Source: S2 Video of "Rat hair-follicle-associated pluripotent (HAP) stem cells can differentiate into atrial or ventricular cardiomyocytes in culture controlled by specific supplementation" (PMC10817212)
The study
The authors dissect whisker (vibrissa) hair follicles from four-week-old F344 rats, place the upper part, which contains the bulge area with hair-follicle-associated pluripotent (HAP) stem cells, in Matrigel culture, and test how added supplements affect the cells that arise. Cultures run for 21 days in total.

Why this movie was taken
To record live cultures directly with a microscope video camera. No fluorescent marker or genetic modification is mentioned for this recording; the frames look like transmitted light, so colour reports no molecule. The opening clip is labelled "Non-supplemented cardiomyocytes" (the authors' name for cultures without added factors). The last frame shows a different field without a label. The file probably joins clips of several conditions: non-supplemented, atrial-protocol (isoproterenol, activin A, BMP4, bFGF, then cyclosporin A) and ventricular-protocol (activin A, BMP4, bFGF, then IWP4 and VEGF, then VEGF alone); their order is not stated, so rely on labels. Single panel, 353 frames; frame interval, playback speed, scale and exact day of filming are not given.

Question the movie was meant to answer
What do the living cells look like and do over time in each culture condition, and does this differ between conditions?

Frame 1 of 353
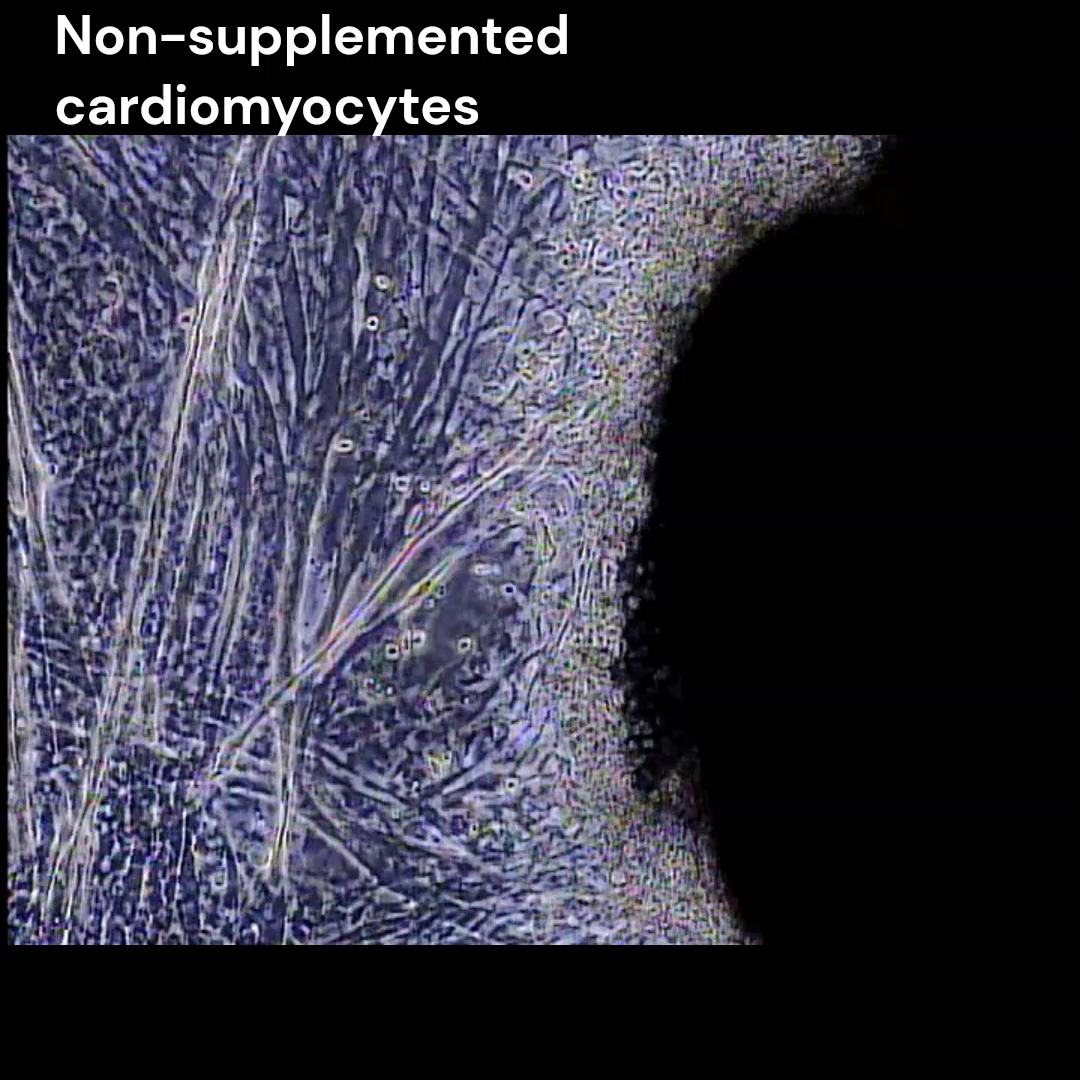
The rat whisker follicle has seeded a dense outgrowth of cells, and the question is whether these cells behave like heart muscle. The upper follicle carries the bulge, a niche whose HAP stem cells, in earlier work, migrated out of explants and gave rise to neurons, glia, keratinocytes, smooth muscle and beating cardiomyocytes. This label marks cultures without added factors, so any cardiac behaviour here is the baseline against which the atrial and ventricular protocols would be judged.

The opaque mass is probably the explant itself, too thick to transmit light, and tightly packed cells crowd its margin. Farther out, the cells have spread into a nearly confluent layer of elongated, spindle-shaped cells aligned in parallel. Some have gathered into long, taut cords, one running obliquely toward the explant, as expected when contractile cells pull on each other and on the matrix. A few small rounded cells on top may be detached, dividing or dying.

Shape alone cannot identify these cells, because fibroblasts, smooth muscle and immature cardiomyocytes can all look like this. A still frame cannot show beating either. The telling evidence would be rhythmic, repeated shortening that tugs on the cords and neighbouring cells, driven in cardiomyocytes by calcium transients and spread through gap junctions.

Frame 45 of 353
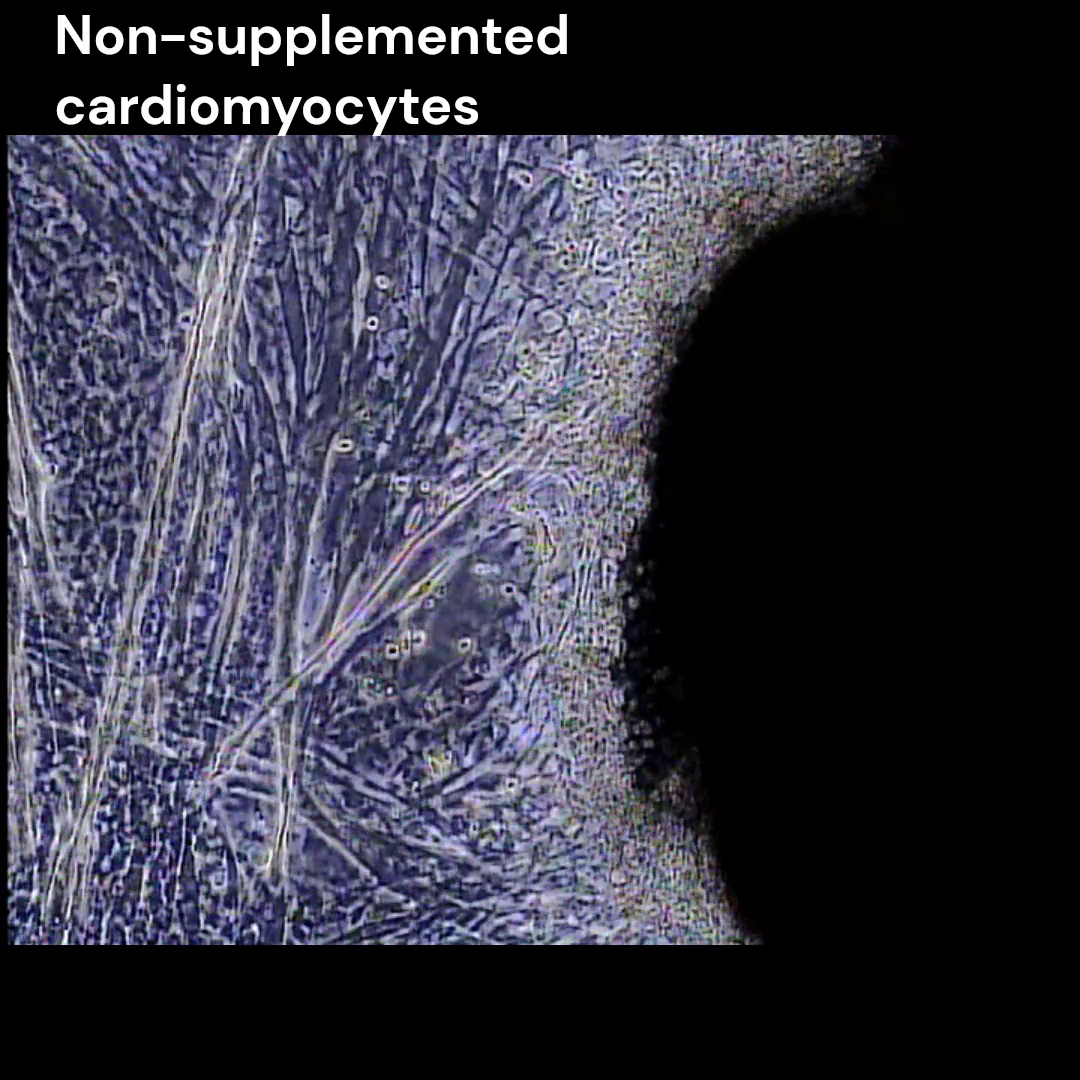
The unsupplemented outgrowth is already beating, in small groups of cells along the explant margin. The margin where the oblique cord meets the explant jerks toward the explant at frames 7, 13, 20 and 35, reaches its peak within one or two frames and springs back within about three. The movement is tiny, less than a tenth of the width of a small round cell, but it recurs in the same place and direction while the cords and spindle cells farther out stay still, so drift cannot explain it.

A smaller patch lower on the margin contracts separately, mostly every 6–7 frames (3, 9, 16, 22–23, 28, 35, 42). It keeps going while the upper patch rests between 20 and 35. The two patches therefore seem to follow separate rhythms, as expected when islands of excitable cells are poorly coupled across non-contractile neighbours.

Fast shortening, quick recoil and repetition fit cardiomyocytes, in which each calcium transient triggers the sarcomeres, although the movie reports neither calcium nor sarcomeres. The oblique cord stays straight and unmoved, so it is probably a passive cable under steady tension.

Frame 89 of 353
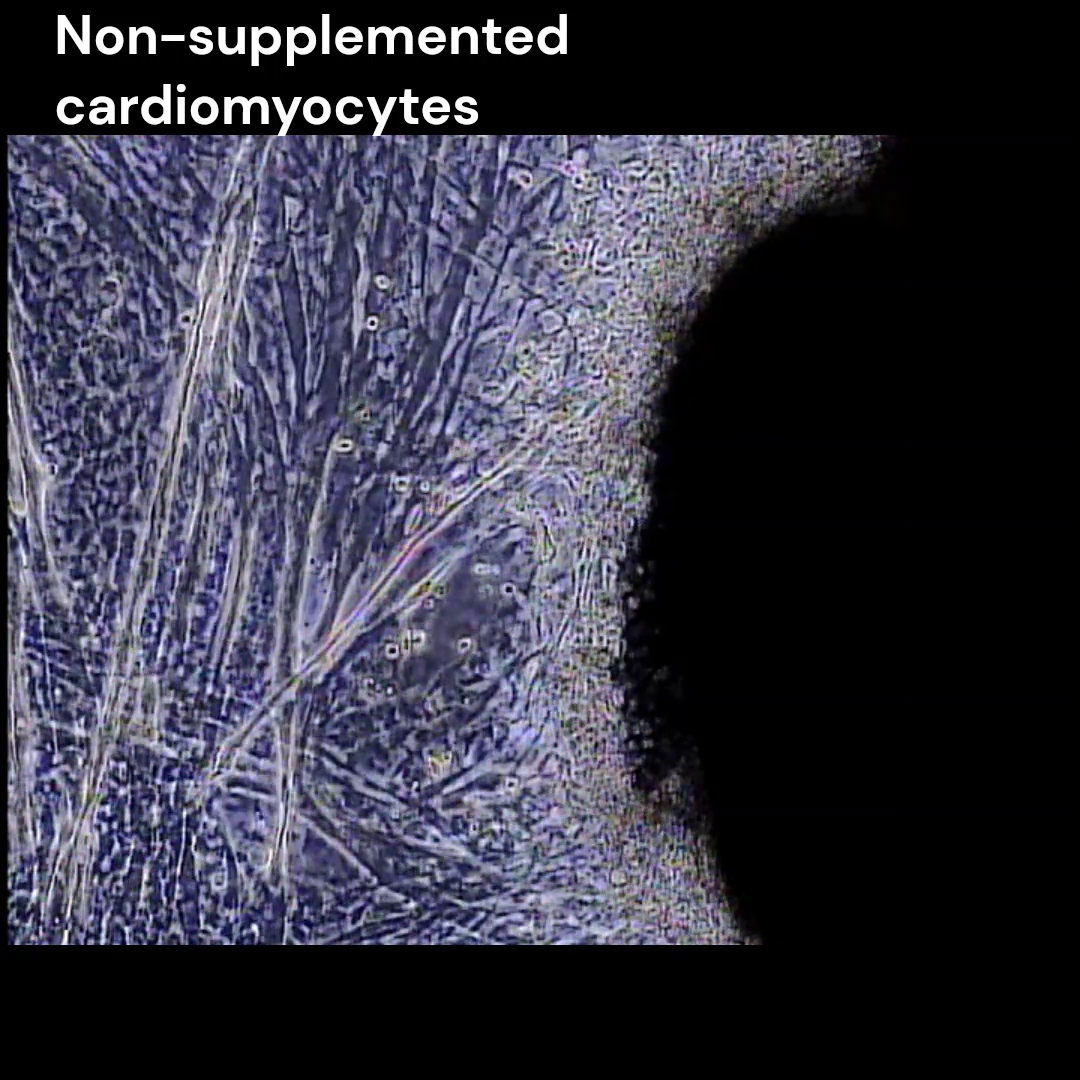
The explant margin goes on beating, and its patches keep different time. The patch where the oblique cord joins the margin contracts at about frames 50, 56, 62, 80 and 86. Its shortest interval is about six frames, but it falls silent for 18 frames after 62. A strand beside the explant, farther along the margin, moves weakly but evenly through that pause, at 49, 55, 61, 67, 73, 80 and 86. The shorter rhythm is therefore still present in the tissue while the upper patch is quiet.

One explanation is that impulses reach the upper patch only intermittently, because gap-junction coupling through intervening non-muscle cells is weak. Another is that each patch has its own pacemaker and the upper one is unstable. Motion alone cannot separate these.

The oblique cord does not move measurably, even at the beats. The changing detail along its edge is colour fringing, not twitching. No cell migrates or divides, so this stretch is short in real time, as a beating rhythm also implies.

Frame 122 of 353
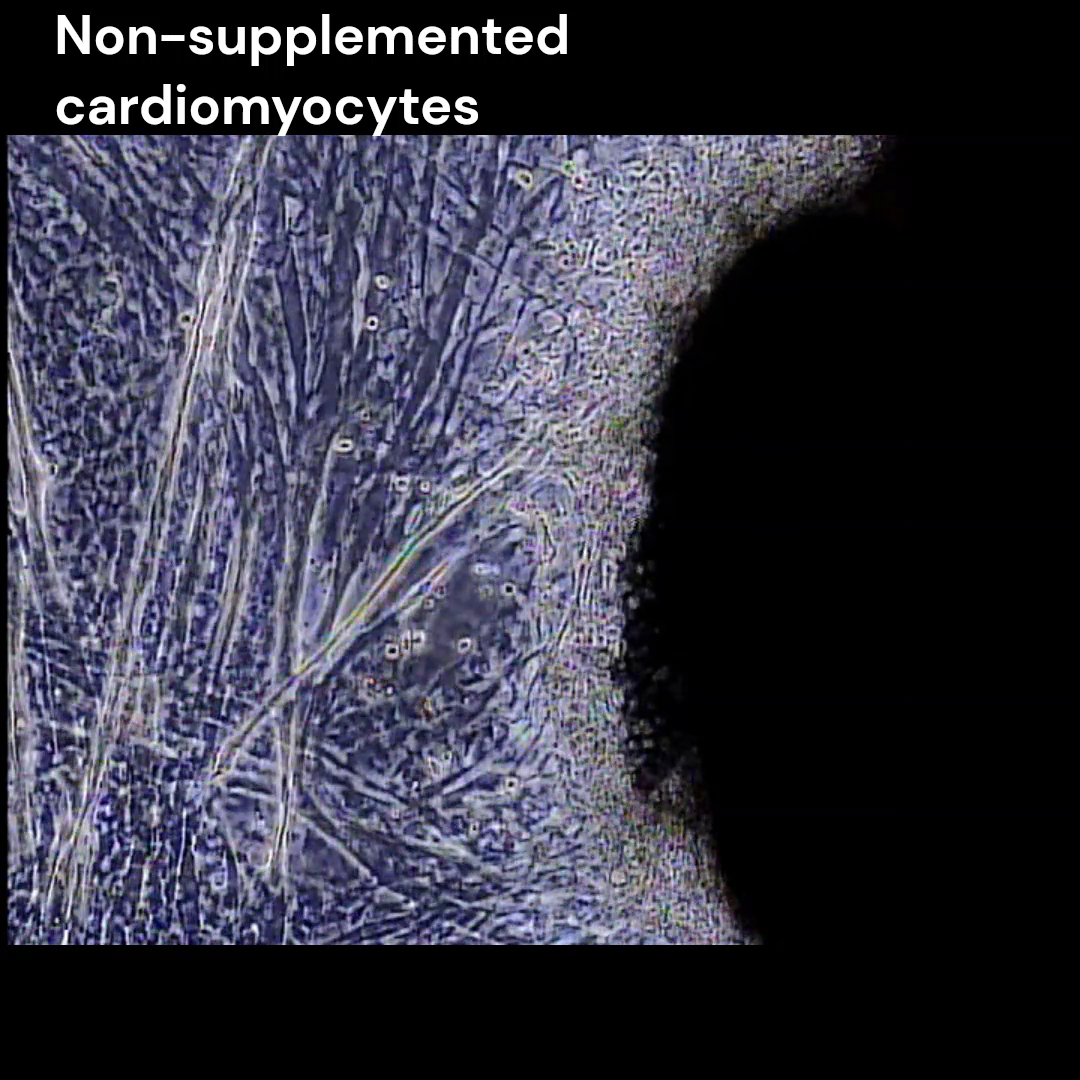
The upper margin patch resumes beating after another pause, with contractions at about frames 101, 107, 114 and 120. Before that it rests for 15 frames, while the strand beside the explant moves at 92, 98, 105, 111 and 116, and the small lower patch at 98, 103, 110 and 116, then again at 122. The lower patch followed the upper one by two or three frames early in the clip and now precedes it by three or four. This changing order argues against one wave travelling along the margin at constant speed and favours weakly coupled, partly independent pacemakers.

The contractile cells are confined to the explant edge and its immediate border. The cords and the wide sheet of spindle cells do not move with the beats, so most of the outgrowth is probably non-contractile or too stiffly anchored to show shortening. The oblique cord's switch in appearance at frames 100 and 122 comes without displacement and is best explained by colour fringing.

The unsupplemented culture therefore beats on its own, but locally, weakly and irregularly. Repeated fast shortening supports cardiomyocytes, though smooth muscle is not excluded by motion alone.

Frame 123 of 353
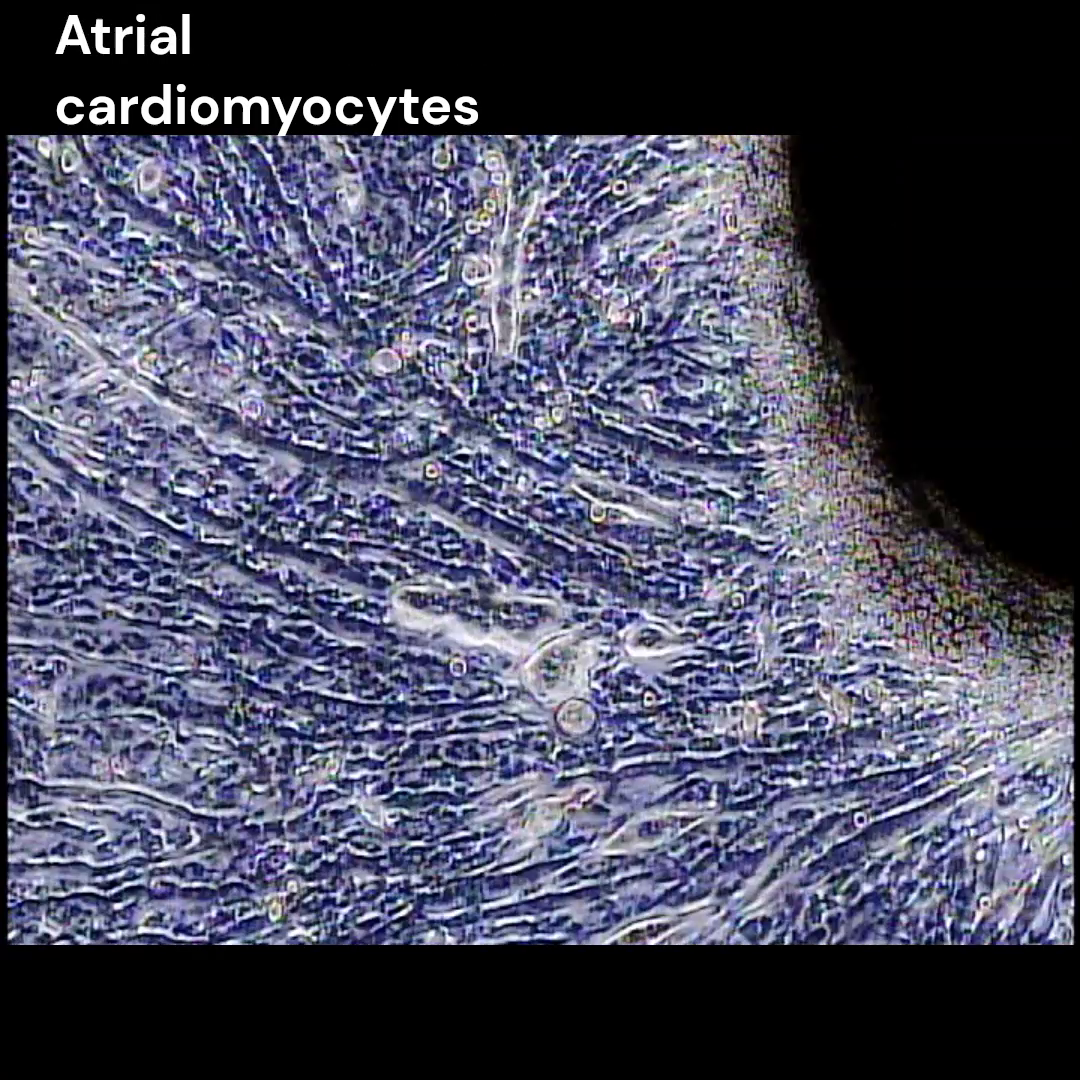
The movie now turns to a different culture, grown under the atrial protocol, so the contrast with the last frame is not a change in the same cells. Here too the opaque follicle explant is bordered by crowded cells, and the outgrowth forms a dense sheet of elongated cells in sweeping parallel bundles, with fewer isolated taut cords than in the unsupplemented field. Such alignment would let neighbours pull along a shared axis, but crowded fibroblasts and smooth muscle align too, and one field cannot show that the supplements caused the difference.

In other stem-cell systems, activin A and BMP4 push cells toward cardiac mesoderm, bFGF supports growth, and cyclosporin A can favour cardiomyocyte formation. Isoproterenol acts through beta-adrenergic receptors and cAMP. "Atrial" remains the authors' label, since shape shows neither chamber identity nor beating. The bright-edged rounded bodies and tube-like structures are probably thick or loosely attached cells and could serve as landmarks for any contraction.

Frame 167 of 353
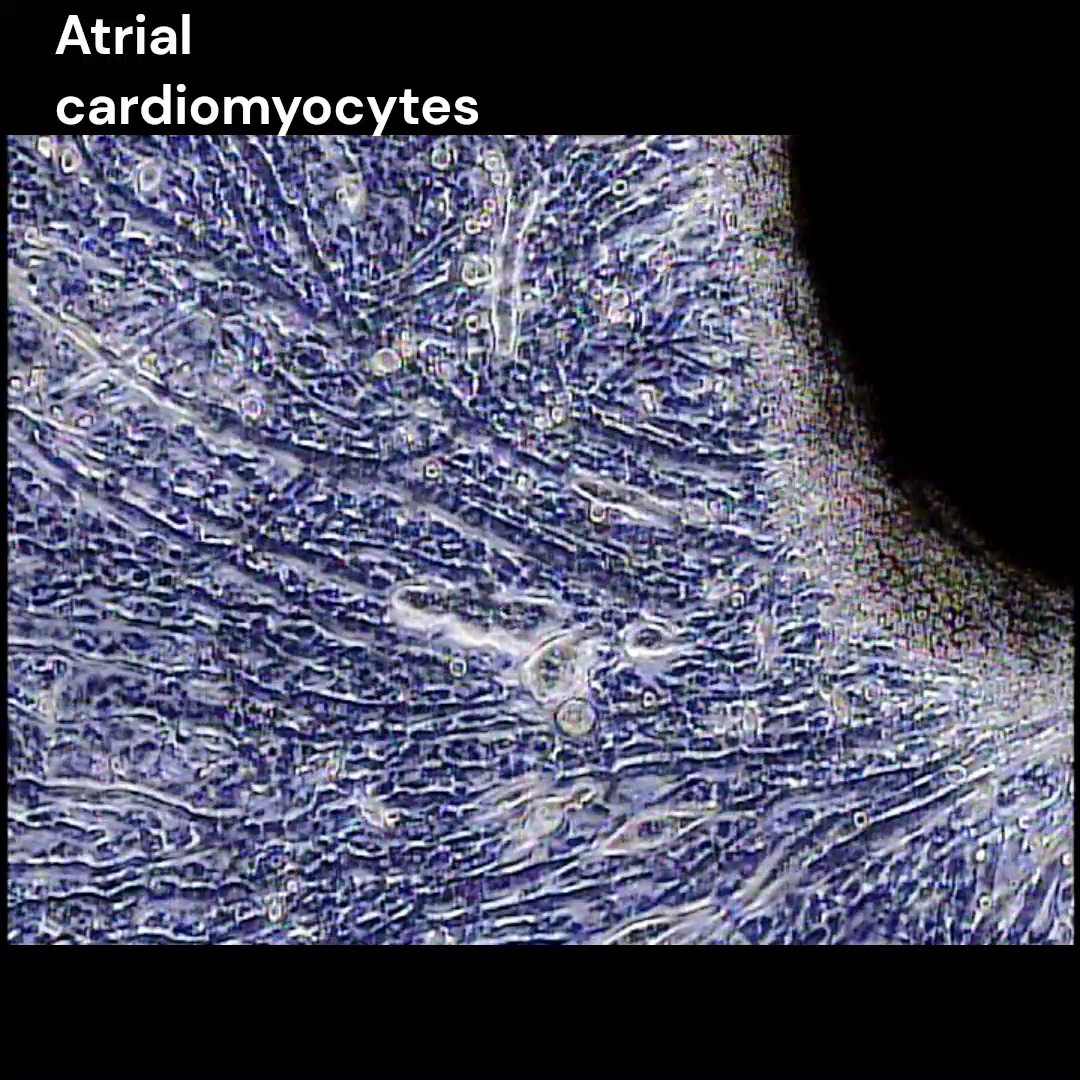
The atrial-protocol culture beats visibly across much of the outgrowth. At frames 125, 139, 145, 152, 158 and 164 the rounded cells and the elongated body beside them are pulled along the bundles, away from the explant, and spring back within two or three frames. Cells below the upright tube move at the same beats, toward the tube, and strands farther out twitch too. The far parallel bundles stay still, so this is local shortening, not drift.

The rounded bodies move about twice as far as anything in the unsupplemented margin. Separate groups twitch together to within about one frame, which suggests electrical coupling, as gap junctions provide between cardiomyocytes.

One beat is informative because the outgrowth misses it. At 132–133 the explant margin contracts on time, but the rounded cells and the cells near the tube do not move. The margin's rhythm, one beat every 6–7 frames, continues through their 14-frame gap. Probably the impulse starts in or near the explant and failed that time to spread outward, although a separate pacemaker at the margin is possible. The sheet's crowded cells hold firmly to it and are carried back elastically after each beat.

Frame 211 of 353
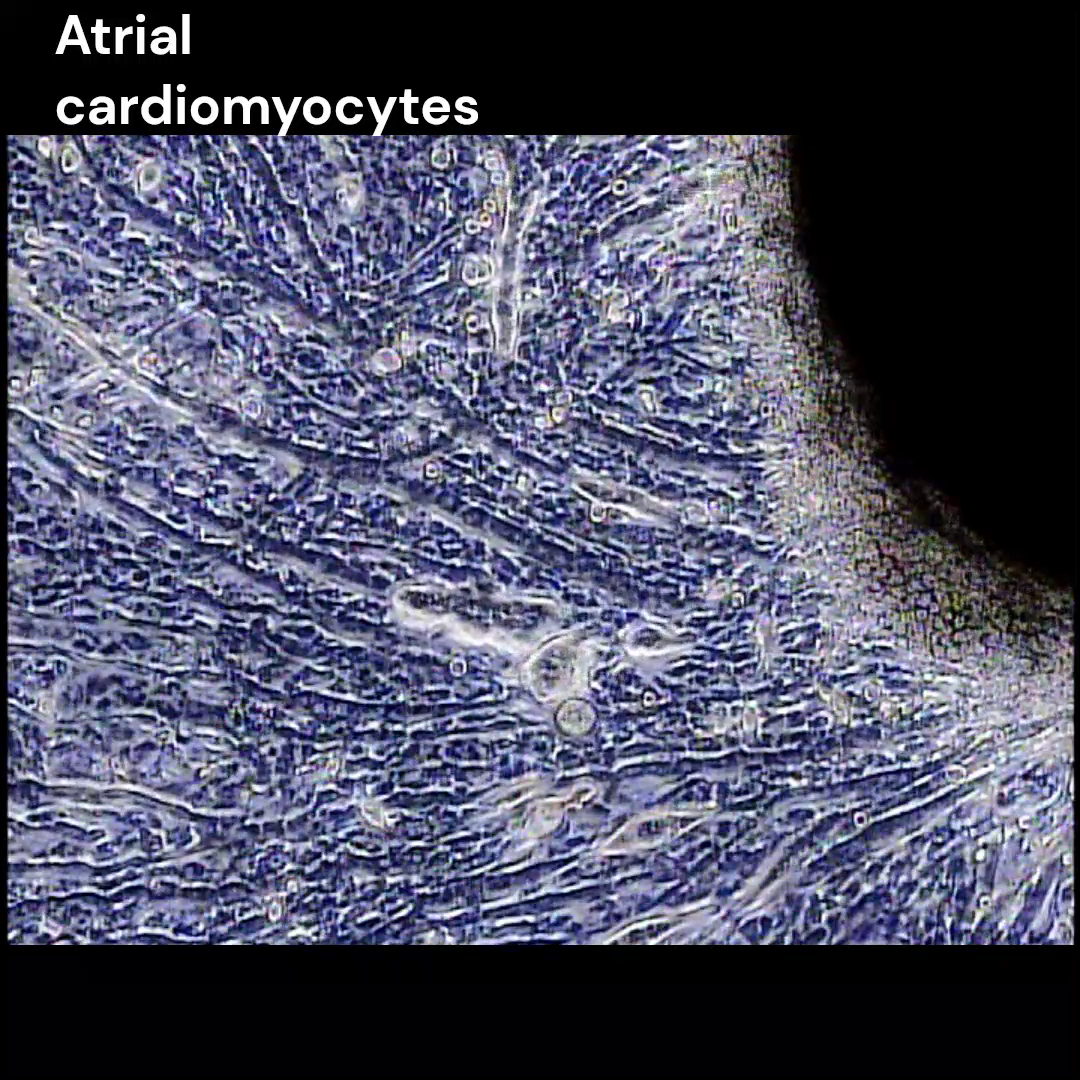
The atrial-protocol outgrowth beats with a steady rhythm through this interval. The rounded cells, the elongated body beside them and the cells around the upright tube contract at frames 171, 177, 184, 190, 197, 203 and 210, always six or seven frames apart. The explant margin contracts at every one of these beats, to within a frame, so each margin beat is now matched in the outgrowth, unlike the single failure earlier.

Such regular, one-to-one activity suggests a dominant pacemaker driving coupled cells. In heart muscle, current passing through gap junctions brings neighbours to threshold nearly together, and each cell's calcium transient then shortens its sarcomeres. The movie shows only the shortening. Because the groups pull in different directions, each toward its own anchorage, the sheet is not simply being dragged as a block by the explant.

Contraction is brief, one or two frames, and recovery is complete before the next beat. The far parallel bundles still do not take part. They are probably fibroblast-like cells or poorly contractile cells under steady tension. Regular beating supports a cardiac identity, but nothing here identifies the cells as atrial.

